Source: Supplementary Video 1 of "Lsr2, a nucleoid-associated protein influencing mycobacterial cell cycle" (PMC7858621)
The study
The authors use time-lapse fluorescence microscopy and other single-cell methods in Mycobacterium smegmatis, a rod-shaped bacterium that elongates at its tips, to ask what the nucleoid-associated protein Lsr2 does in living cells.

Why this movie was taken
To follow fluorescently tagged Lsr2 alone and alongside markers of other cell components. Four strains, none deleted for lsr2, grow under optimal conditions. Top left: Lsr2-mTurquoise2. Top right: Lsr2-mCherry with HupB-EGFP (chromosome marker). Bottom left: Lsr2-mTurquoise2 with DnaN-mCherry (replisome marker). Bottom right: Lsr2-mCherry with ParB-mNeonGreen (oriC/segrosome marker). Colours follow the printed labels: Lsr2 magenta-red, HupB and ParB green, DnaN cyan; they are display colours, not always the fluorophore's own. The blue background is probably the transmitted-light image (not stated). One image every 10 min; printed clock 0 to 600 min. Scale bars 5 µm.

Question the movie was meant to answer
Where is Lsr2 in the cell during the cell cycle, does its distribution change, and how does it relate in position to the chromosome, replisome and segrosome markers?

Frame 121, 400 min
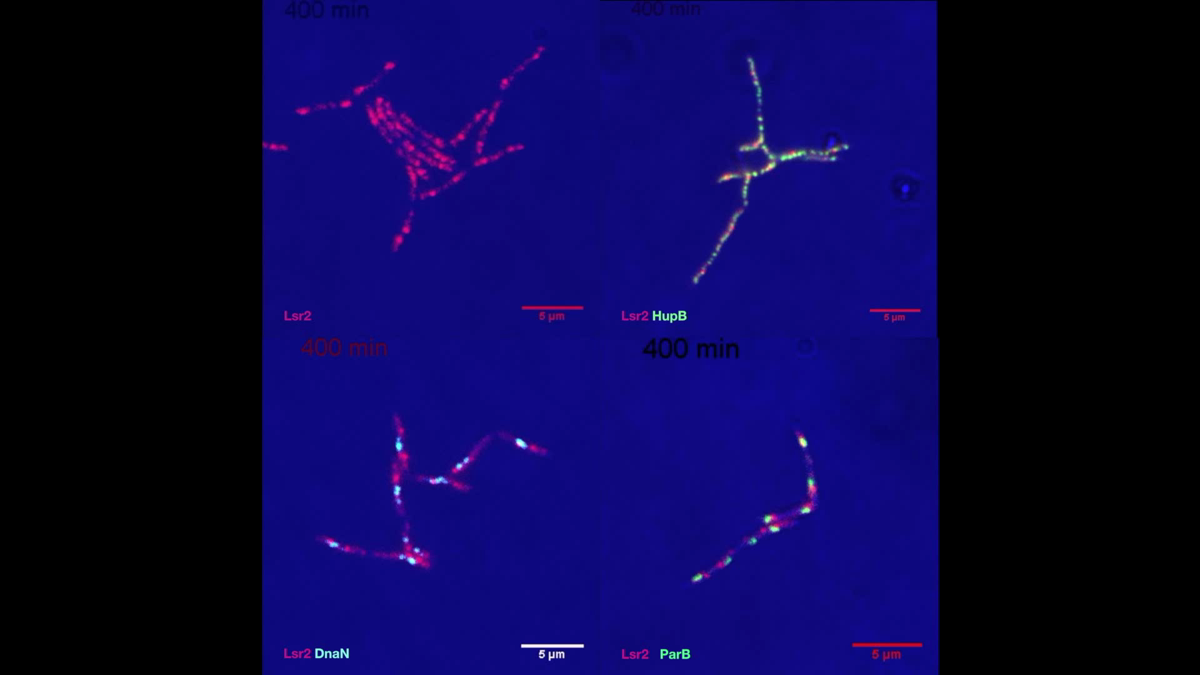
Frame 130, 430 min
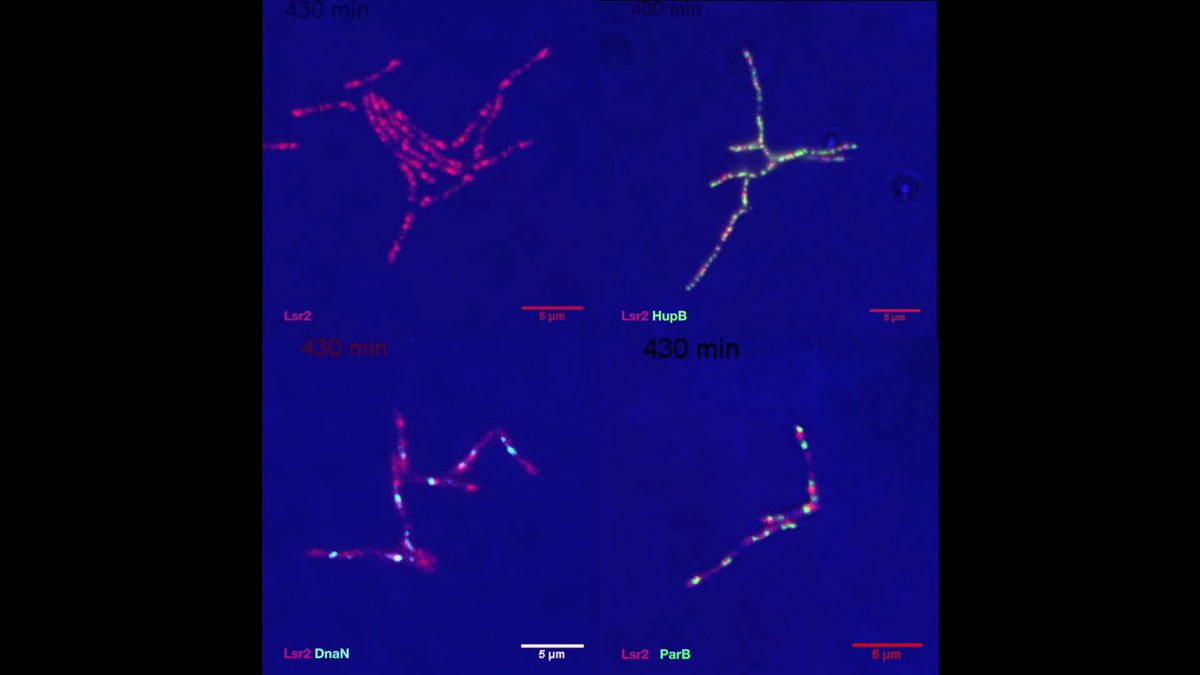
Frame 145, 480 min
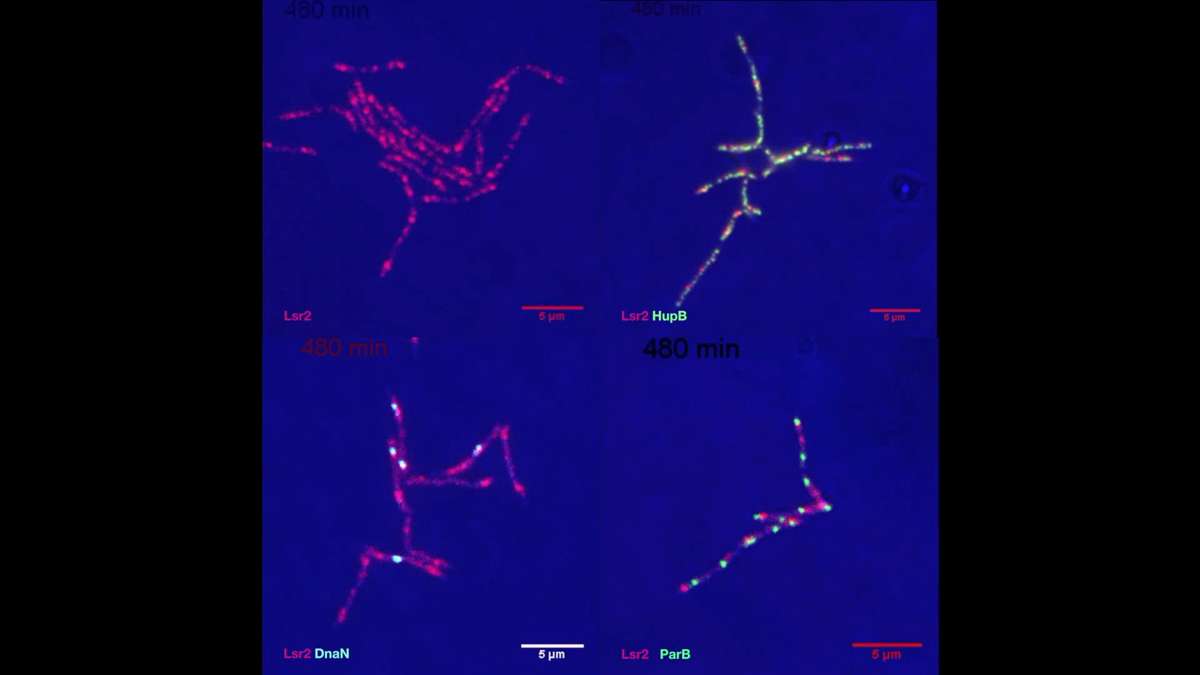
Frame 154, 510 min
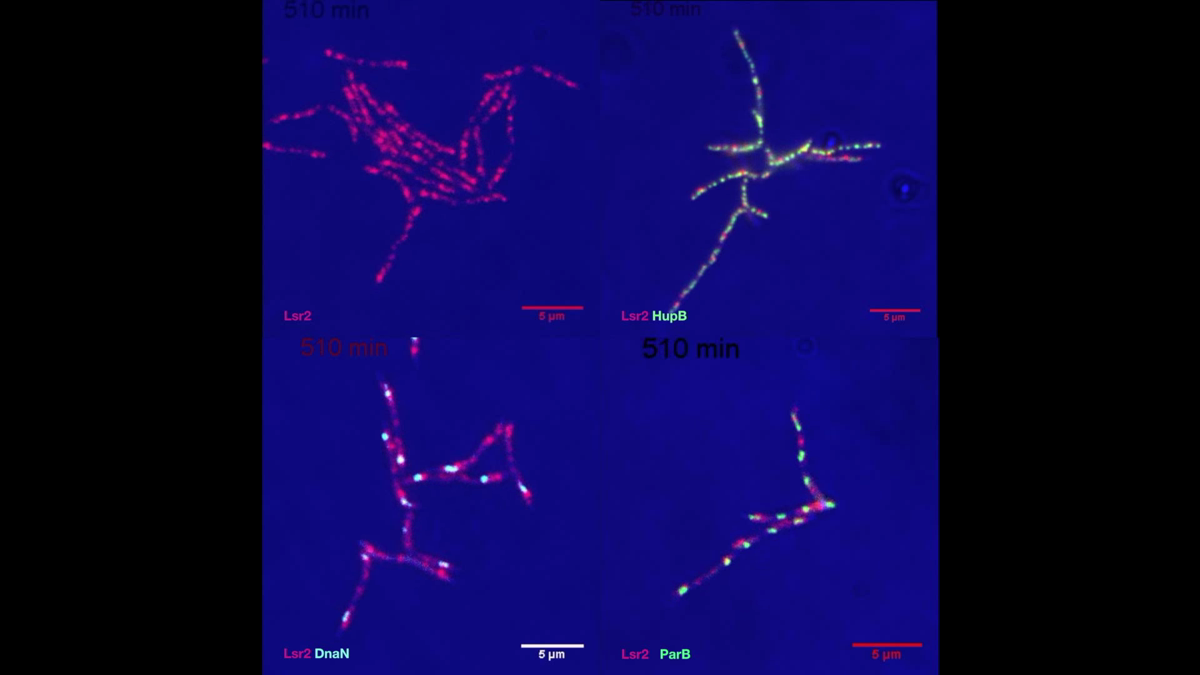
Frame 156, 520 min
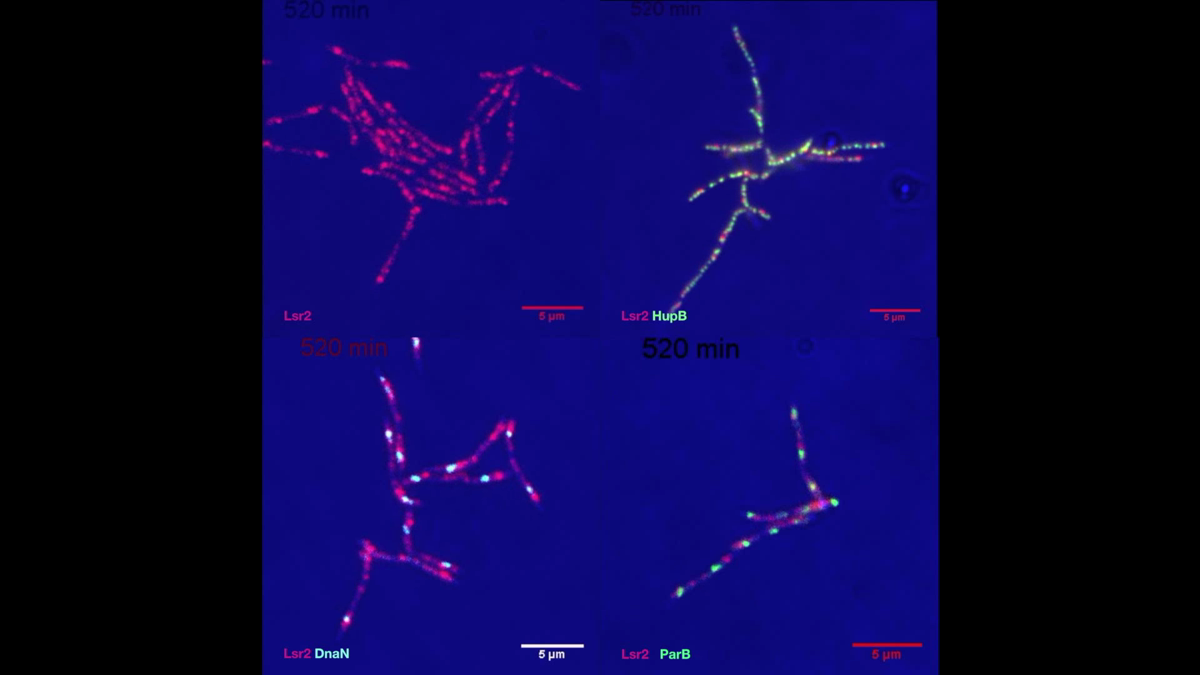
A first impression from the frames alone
One cell becomes Lsr2-rich and HupB-poor while its nucleoid tip stops advancing. Seen: from about 400 min this cell turns steadily Lsr2-dominated. The notes put its displayed Lsr2/HupB ratio at about 1 rising to 2, with other cells staying near 1. At 520-600 min its nucleoid tip barely advances, while its parallel neighbour keeps lengthening beside it. Inference: its chromosome may have entered another state (Lsr2-dominated compaction, arrest or damage). A fluorophore explanation is at least as likely: in a cell that stops growing, mCherry could keep maturing while bleached EGFP is no longer replaced, so the ratio drifts without any change in real protein ratio. Tilt out of focus is also possible, because the crowded centre is hazy by then.

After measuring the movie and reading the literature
One slowing bacterium becomes unusually rich in Lsr2
In one small colony of mycobacteria, a single cell gained far more of the DNA-bridging protein Lsr2 per unit length than its neighbour, and later its tip stopped advancing while the neighbour kept growing; the cause is untested.

This is one cell in one colony, and the tests that would settle its cause (raw channels, swapped fluorophores, z-stack, DNA stain) cannot be run on the published movie. What is seen is nevertheless clear: the lower cell of the right-hand arm becomes Lsr2-rich and its pole later stops.

The change is mainly a gain of Lsr2. With the red part of the green display colour removed, the cell's Lsr2/HupB ratio rises from 0.36 near 400 min to 1.50 at 497 min and stays near 1.5-1.9. At 600 min none of 13 other stretches exceeds 0.68, and the ranking holds for three unmixing factors. In the last 2 um of nucleoid, Lsr2 rises about 2.8-fold against 14% in the neighbour. HupB does fall, but ends only about 20% below the neighbour.

Most of the rise comes while the nucleoid tip still advances at about 1 um/h. The outline stalls near 520-540 min and the nucleoid tip near 550 min, leaving a nucleoid-free end of 1.4-2 um. The cell was already slower than its neighbour at 400-450 min, so causal order is not established.

The first reader suggested that a stalled cell drifts red because mCherry matures while EGFP bleaches. A prompted check of other tips speaks against this as a general rule: three others paused for about an hour or more, and none became lastingly Lsr2-rich. The same check weakens the biological reading, because pausing does not bring Lsr2 richness, and a cell with a brief local ratio of 1.45 kept growing. The lasting combination is seen in one cell only.

Focus and overlap remain possible. The green profile is as narrow as the neighbour's, but the red one is wider, the far end is blurred and the base is crowded. A hazy neighbour is not lastingly red.

Compaction and damage are not shown; the beaded HupB pattern stays, unlike drug-arrested cells. Stress is only an inference from the nearest known result, that bulk Lsr2 rises under hypoxia. The source paper shows positions rather than ratios in Figs 2, 4, 5 and 6, and the text and supplement passages read do not mention it. What is left as new is one untreated cell, worth a check in the raw data.

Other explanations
1. mCherry maturing while EGFP bleaches after growth stops (about 15%). For: early colony-wide drift of the ratio; HupB per column falls. Against: the rise precedes the standstill; total HupB still rises; three other paused tips show no lasting rise; maturation takes minutes to tens of minutes (yeast). Those pauses were about 60-110 min and ended, so they are not perfect matches.
2. Tilt, depth or colour-dependent focus (about 20%). For: far end smooth in transmitted light; red profile wide; weak signal appears beyond the nucleoid late, 2-12% of it. Against: green width unchanged; wide-band Lsr2 sum rises from 140 to 638 per column; a hazy neighbour has ratio 0.35-0.49 at 550-600 min, though 0.74-0.82 when it first appears. Tilt could still shorten the apparent advance.
3. Overlap with a second cell or debris (about 10%). For: crowding, wide red profile. Against: an ordinary cell would add HupB too.
4. Ordinary cell-cycle variation of Lsr2 foci (about 5%). For: brief local ratios of 1.2-1.5 elsewhere. Against: here it lasts over 100 min and spreads along the nucleoid.

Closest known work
Nearest: PMC8125055 (opened). M. smegmatis under hypoxia has 4.2 times more lsr2 mRNA and more Lsr2 protein. Same: Lsr2 rises in a poor state. Differs: bulk culture, imposed hypoxia, no HupB reference. What is left as new: one untreated single cell with a lasting high Lsr2/HupB ratio that later stops.
PMC6761567 (opened): nalidixic acid stops growth and compacts HupB-EGFP nucleoids. Same: growth stop with HupB imaged. Differs: drug, no Lsr2; here the beads stay.
PMC10066036 (opened): Lsr2 foci dissolve into phage replication zones; not seen here.
PMC10028186 (opened): msIHF depletion shrinks the nucleoid; the passages found do not follow Lsr2 level.
PMC11237743 (opened): Lsr2 and polymerase exchange; no per-cell Lsr2 level in the passages found.
PMC5802385 (opened): GFP and mCherry maturation in yeast, for rival 1.
Searches gave no title or opening about a single-cell Lsr2/HupB ratio.

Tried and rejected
- Colony-wide bleaching or rescaling as sole cause: panel without this cell is flat or falling.
- Unmixing error: outlier survives factors 0.3-0.6.
- Saturation: about 20 or fewer green and at most 1 red pixels near maximum in the frames tested.
- Repeated frames: most movie frames repeat the previous image; bad field at 260 min precedes the window.
- Pause alone causes the ratio rise: 0 of 3 other pausing tips. Tracks of the centre-south-east tip jumped, and the side branch at (707,236) is a faint, noisy feature (0.42-1.09 while still); neither is counted.
- The south-west arm, with brief local ratios to 1.47, leaves the measured area at the label, so its speed could not be tested.
- Outline gaps before 520 min dropped as unreliable.
- Calibrating colours on the printed labels failed; 0.48 rests on the lower envelope.
- Lsr2-only panel has no HupB reference, so it cannot test the claim.

